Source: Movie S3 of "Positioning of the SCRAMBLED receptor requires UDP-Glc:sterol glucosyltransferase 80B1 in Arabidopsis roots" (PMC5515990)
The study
The authors examine Arabidopsis thaliana plants with mutations in the two UDP-Glc:sterol glucosyltransferase genes, UGT80A2 and UGT80B1, whose enzymes attach glucose to membrane sterols. They measure sterol glucosides, root hair patterning and the behaviour of cell fate regulators, and ask where the UGT80B1 enzyme itself is found.

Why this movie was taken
It is part of the live imaging of the UGT80B1 protein inside cells. It shows epidermal cells of the hypocotyl (seedling stem) of dark-grown plants expressing UGT80B1 fused to GFP under the strong 35S promoter; the construct was introduced into ugt80B1 mutant plants. The only stated signal is UGT80B1:GFP, shown here in greyscale (brighter means more GFP). Single-panel confocal time-lapse, one image every 10 s, 10 frames (about 90 s if none were omitted), 512 by 512 pixels. The legend gives a 10 µm scale bar, but none is visible in the first and last frames; no clock is printed.

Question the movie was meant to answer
Where in the cell is UGT80B1:GFP, and do the labelled structures change over time?

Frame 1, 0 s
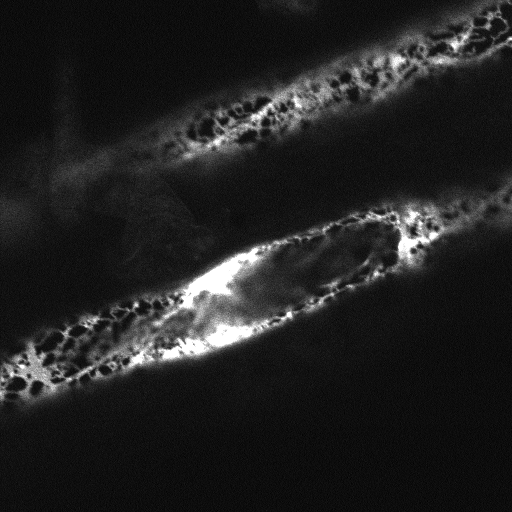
These are elongated hypocotyl epidermal cells, in which a large vacuole normally presses the cytoplasm into a thin layer under the plasma membrane. Within that layer, the plant ER forms tubules and flat cisternae that actin and myosin continually remodel, while streaming carries organelles past. UGT80B1 glucosylates membrane sterols, so where it sits limits where sterol glucosides could be made; the time-lapse asks which compartment holds the fusion protein and how quickly that compartment rearranges.

At this moment UGT80B1:GFP occupies a lacy, ER-like network. Where the optical section grazes the cortex, as in the upper cell file, the protein outlines many unlabelled gaps, and at one end of the lower file a sheet-like patch extends strands between them. Where the section cuts deeper, the label narrows to a perforated lining around a dim interior, probably the vacuole. Dense, saturated masses on both flanks of that cell suggest thick cytoplasm or packed membrane, possibly near the nucleus, though no nucleus is resolved.

The gaps could be spaces between tubules or organelles that exclude the protein. No ER marker is present, and 35S-driven overexpression could itself enlarge or redistribute the compartment, so ER identity remains an inference. A single frame cannot show movement.

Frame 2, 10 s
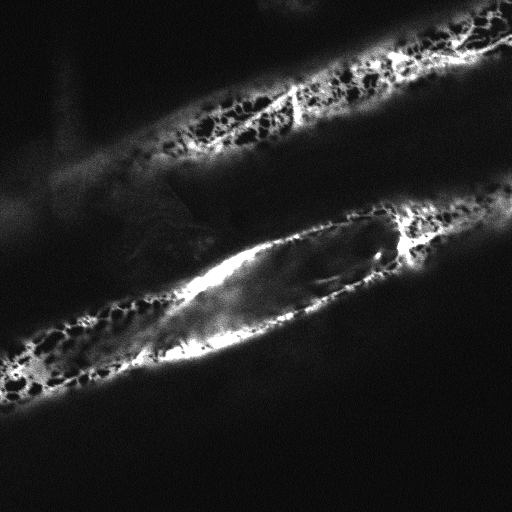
The layer carrying UGT80B1:GFP looks rearranged within 10 s, but much of this probably comes from the section settling deeper into the cell. The upper cell's mesh brightens and sharpens along its whole length at once, which local remodelling would not do. Its oblique strand, already present but fainter, now runs as a thick, straight cable and meets a short, steep rod. Plant ER cables commonly follow actin bundles, although actin is not labelled here. Several large gaps beside the strand keep their shape, so part of the network holds its layout.

In the lower cell, the dense mass on the upper flank has lost its inward bulge and lies as a smoother band along the cell edge. Mobile cytoplasm could do this, but so could a section passing beside the bulge. A compact spot and a short streak now stand clear of the lining in the dim interior, where fainter strands hugged it before; they may be parts of strands crossing or bordering the vacuole.

Sampling every 10 s cannot trace individual strands.

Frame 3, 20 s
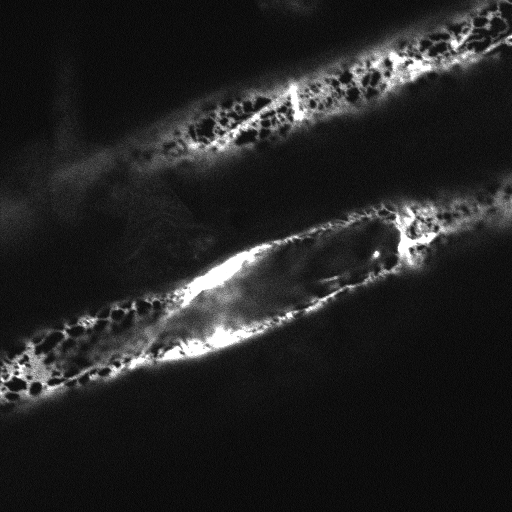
The network carrying UGT80B1:GFP is being remodelled link by link while its larger framework holds. In the upper cell, a strand that projected part-way into one gap at 10 s now spans it, leaving two narrow gaps, and a small gap just below has widened. Tubule extension and fusion would produce this in ER, though a strand moving into the focal plane could look similar. Farther along the cell, the bright edge band has faded while a dense patch sits beside it, as if membrane or cytoplasm had shifted along the cortex.

The steep rod stays in place while its link to the oblique strand weakens. It crosses much of the cell's lit width, with coarse mesh on one side and finer mesh on the other, so it may be cytoplasm lining a cross wall. A dense ER strand is also possible, as is an ER body, a spindle-shaped compartment about 10 µm long found in Arabidopsis hypocotyl epidermis (PMC6959254).

In the lower cell, the interior spot and streak barely move, so not everything labelled is streaming rapidly, while the thin lining near the end wall becomes lacier.

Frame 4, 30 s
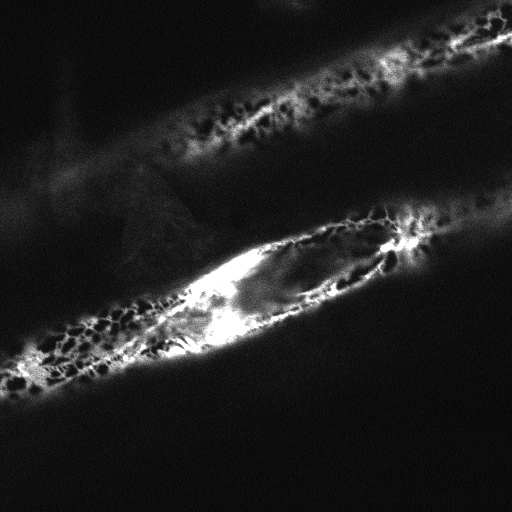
Most of this interval's change probably reflects a shift in the section relative to the cells rather than remodelling. The upper cell's whole mesh blurs at once, while more of the lower cell's network appears face-on, as if the plane had moved outward toward the cortex. The loss of the rod therefore cannot be read as movement or breakdown, though the oblique strand beside it persists.

In the lower cell, the two dense flank masses now join across the interior around dimmer pockets. UGT80B1:GFP therefore probably occupies one thick cytoplasmic region wrapped around the vacuole, rather than two separate bodies. Inward flow could add to this, and nearby nuclear membrane is possible but unresolved. Toward the end wall, a longer strand lies where the short streak was, separated from the lining by elongated gaps. This supports the streak having been part of a strand, perhaps bordering the vacuole. The isolated spot is gone, and a dense patch now reaches inward from the wall nearby, but 10 s sampling cannot link them.

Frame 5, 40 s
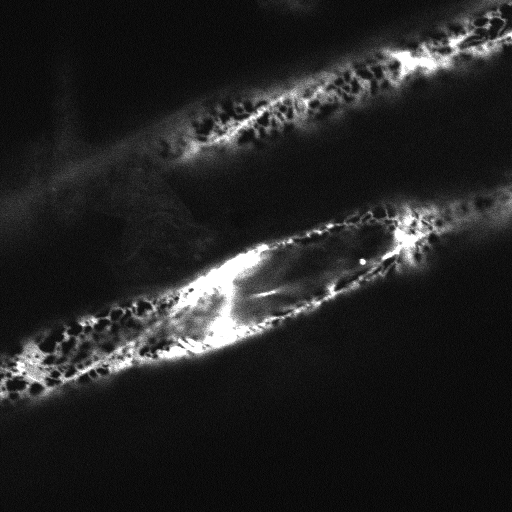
The section has come only part of the way back. The upper cell's mesh sharpens somewhat and its oblique strand looks longer and more continuous, consistent with a stable cable that had been partly out of focus. The steep rod is still missing, however, and the lower cell still looks much as it did 10 s ago, with its flank masses joined across the interior.

That link is now a narrow band, probably a transvacuolar strand or sheet seen edge-on, which strengthens the case for one connected region of labelled cytoplasm. Because the section moved only modestly, some of the narrowing could be real reshaping.

Farther along the upper cell, the diffuse patch of 30 s is compact and saturated. Better focus contributes, since a dense patch already lay there at 20 s, but it is now more extensive although the surrounding mesh is less sharp. Membrane or cytoplasm has therefore probably gathered there.

An isolated round spot and a short, tapered streak again lie within the lower cell's interior. The streak lies nearer the bridge than at 20 s and well clear of the lining. It could be a different part of a strand running obliquely through the section, or an ER body; whether these are the earlier objects is uncertain.

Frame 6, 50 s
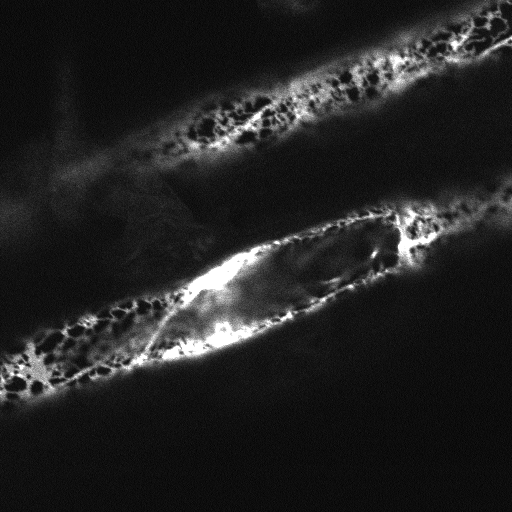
The section has now returned close to where it was at 0 and 20 s, and most of the cortical layout returns with it, so much of the UGT80B1:GFP network has barely changed over 50 s. The upper cell's large gaps and oblique strand reappear almost as before. This is how cortical ER held at persistent sites would look, and such relatively fixed tubules and cisternae are known in plants (PMC4033215).

The main exception lies farther along the upper cell. The mass that was saturated at 40 s is now a finely perforated layer, and it is also much reduced compared with 20 s. Focus alone therefore explains the loss poorly: labelled membrane or cytoplasm has probably moved away along the cortex. The gap that was split in two at 20 s is now mostly open again, so that link was short-lived or has shifted out of the section.

In the lower cell, the band joining the flank masses is reduced to haze, as expected if it lies just off this plane. The thin, straight strand crossing farther from the end wall was already faintly visible at 10–20 s, so it is probably a separate transvacuolar strand, now best seen. A short rod lies almost where the compact spot lay at 20 s; one body turning, or one strand cut at a slightly different angle, could show both shapes.

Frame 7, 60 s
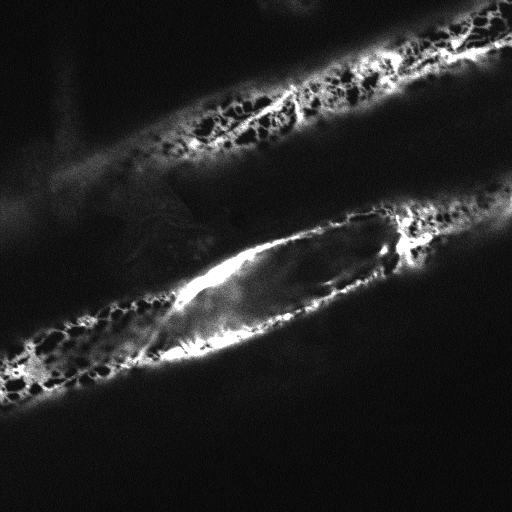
The section has moved a little deeper again and the network closely resembles that at 10 s, so the apparent opening of the upper cell's mesh since 50 s is mostly a change of plane. The oblique strand is strong to its far end and again meets the short, steep rod, in the same place as at 10–20 s. The rod therefore looks like a fixed structure met only by deeper sections, such as cytoplasm lining a cross wall, rather than ER that repeatedly gathers. The thick cable along the cell edge is likewise about as bright as at 10 s.

Against that matching view, individual links of the UGT80B1:GFP network have changed. The gap that held a part-grown strand at 10 s is now open, new gaps have appeared beside the rod, and the dense patch farther along has a different outline. This fits ER tubules extending and retracting, with membrane shifting locally, within a framework that holds.

In the lower cell, the smooth upper flank mass also matches 10 s, so the loss of its bulge says little about flow. The transvacuolar strand stays in place but fades. The compact spot lies slightly closer to the end wall than at 10 s, a small displacement that the change of section explains less easily.

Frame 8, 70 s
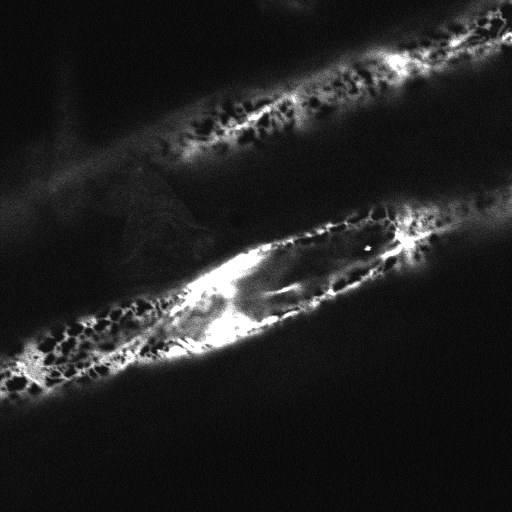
The bridge of UGT80B1:GFP-labelled cytoplasm between the lower cell's flank masses has returned, much as at 30 s, and again the upper cell's mesh blurs while the lower cell's lining opens into polygons. This repeat suggests that the bridge is a lasting structure just off the usual plane, so its loss at 50 s need not have been breakage. It pinches to a waist and spreads onto both flanks, as cytoplasm suspended across a vacuole would. A dimmer pocket beside it could be a vacuole lobe or an unlabelled nucleus; no nuclear marker or clear envelope settles which.

The compact spot now lies farther from the end wall and the streak nearer the bridge, as both did at 40 s in a similar section. Their jump since 60 s may therefore come from cutting oblique strands at another level, rather than from bodies reversing direction. Compared with 40 s itself, the spot stands farther from the lining and the upper cell's saturated patch is smaller, which better supports real movement of labelled cytoplasm over 30 s. The upper cell's oblique strand persists, but blur prevents judging whether its links or steep rod changed.

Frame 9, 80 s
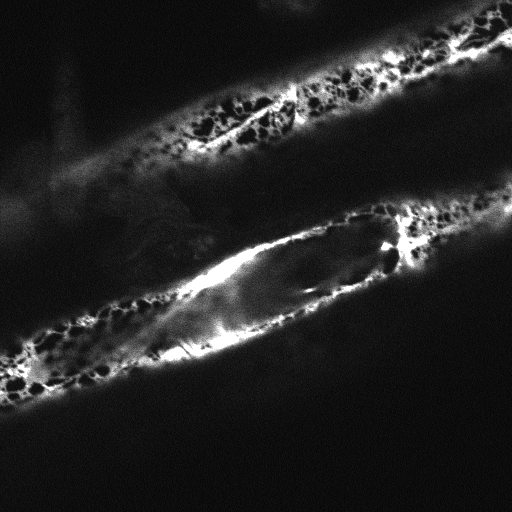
The lower cell's bridge of UGT80B1:GFP-labelled cytoplasm has dropped to a haze with a small inward spur from one flank, just as the upper cell's mesh sharpens. This pairing has now recurred, supporting a lasting bridge just off this plane rather than repeated breakage.

The section is again close to that at 60 s, which makes these two moments the fair comparison. The compact spot is now larger and angular and lies closer to the end-wall lining, beside an enlarged, rounded gap, while the streak lies farther from that wall. They have shifted in opposite directions, so a single stream carrying both is unlikely; separate bodies, or strands that have been reshaped, remain possible. In the upper cell, the dense patch has broken into smaller masses and some links in the finer mesh differ, whereas most of the large gaps are unchanged.

The oblique strand is again continuous and meets the steep bright rod, with wider gaps on the strand's side and finer mesh beyond. The rod reappears in one place whenever the upper mesh is sharpest, which fits cytoplasm lining a cross wall or an anchored ER junction better than a moving body. Without a wall marker, neither is settled.

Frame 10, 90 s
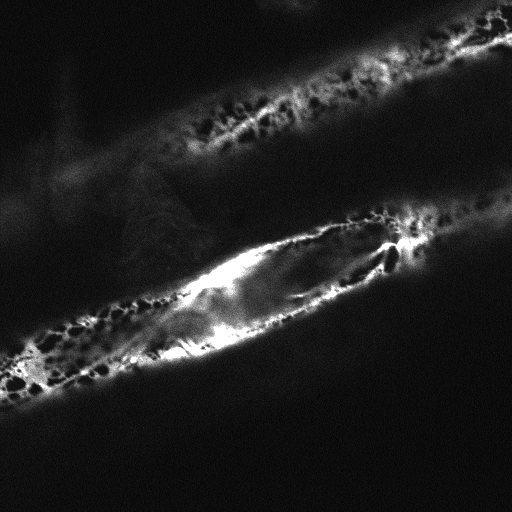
The lower cell's interior "spot" now looks like part of a strand rather than a free body. UGT80B1:GFP runs from the end wall in a bright arch over the rounded gap, then continues as a tapering strand beside the lining, with elongated gaps between them, much as at 30 s. The spot may therefore have been this strand, or its junction with the end-wall cytoplasm, cut by a different section. A strand forming within 10 s is also possible. The streak is thinner and joins the lining more closely, which fits a strand too.

The upper cell's mesh has blurred again as label bulges inward from the lower cell's upper flank around a dim, rounded pocket, either a vacuole lobe or a nucleus. The upper mesh is almost as blurred as at 30 s, yet the bridge is only partly restored, so its cytoplasm may be reshaping as well as shifting in focus. The oblique strand has persisted throughout, supporting a stable cable within an ER-like network whose framework holds while some links and masses change.

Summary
UGT80B1 adds glucose to membrane sterols, so the compartment holding it limits where sterol glucosides could form. Here UGT80B1:GFP fills a lacy, ER-like network in the thin cytoplasm around large, dim interiors that are probably vacuoles. Most change from one moment to the next comes from the section moving slightly up and down: moments at similar depth look alike even 50 s apart (0 and 50 s, 10 and 60 s), while neighbouring moments at different depths do not. The network's framework is therefore persistent. In the upper cell, an oblique strand and many large gaps last from 0 to 90 s. Within that framework, single links change: one crosses a gap by 20 s and the gap is open again at 60 s. A dense patch farther along the cell is extensive at 40 s, reduced at 50 s and broken into smaller masses at 80 s, probably because labelled cytoplasm shifts along the cortex. In plants such movement is driven by myosin along actin, neither labelled here. In the lower cell, dense flank masses appear bridged at 30–40 and 70 s, when the upper mesh is less sharp, so the bridge is probably a lasting structure just off the usual plane. A thin strand, probably transvacuolar, is faint at 10–20 s and clearest at 50 s.

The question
The movie answers partly. UGT80B1:GFP lies in a cortical network with sheet-like patches, strands and dense masses, a pattern that best fits ER, which is also the authors' reading in the movie legend. Without an ER marker, a cytosolic pool around unlabelled organelles is not excluded; tomato sterol glycosyltransferases include cytosolic and membrane-associated forms (PMC5465953). Nor is label at the plasma membrane, which this thin lining cannot separate from cortical ER. Overexpression may also alter distribution.

Some labelled structures do change. The best evidence compares moments at similar depth: 10 with 20 s for links and the edge band, 10 with 60 s for gaps, 20 with 50 s and 40 with 70 s for the dense patch, and 60 with 80 s for the lower cell's spot and streak. Changes across 20–30, 40–50, 60–70, 70–80 and 80–90 s are strongly confounded by depth, and rates or directions of individual strands cannot be measured.

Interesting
Much of the network stays nearly fixed. The sheet-like patch at the far end of the lower cell and the large gaps beside it remain from 0 to 90 s, as do several gaps beside the oblique strand. These may be ER anchored to the plasma membrane, or gaps held by stationary organelles. Persistence is fairly certain, the cause is not. Faster imaging with plasma-membrane contact-site and plastid markers would test this, with and without latrunculin B, which makes plant ER tubules and cisternae more persistent (PMC5853952).

A steep, bright rod recurs at one site in the upper cell (10–20, 60 and 80 s), always when the section is deeper, and separates coarse from fine mesh. Cytoplasm along a cross wall seems likeliest, with an anchored ER junction possible; confidence is moderate to low. A wall stain and z-stacks would decide.

The lower cell's compact spot is isolated at 10–20, 40 and 70 s, but at 30 and 90 s a strand or dense patch occupies that region, and its position shifts with depth. It could be a strand in cross-section, an ER body or another organelle; confidence is low. Rapid z-stacks with ER-body and Golgi markers, in native-promoter lines, would distinguish these.

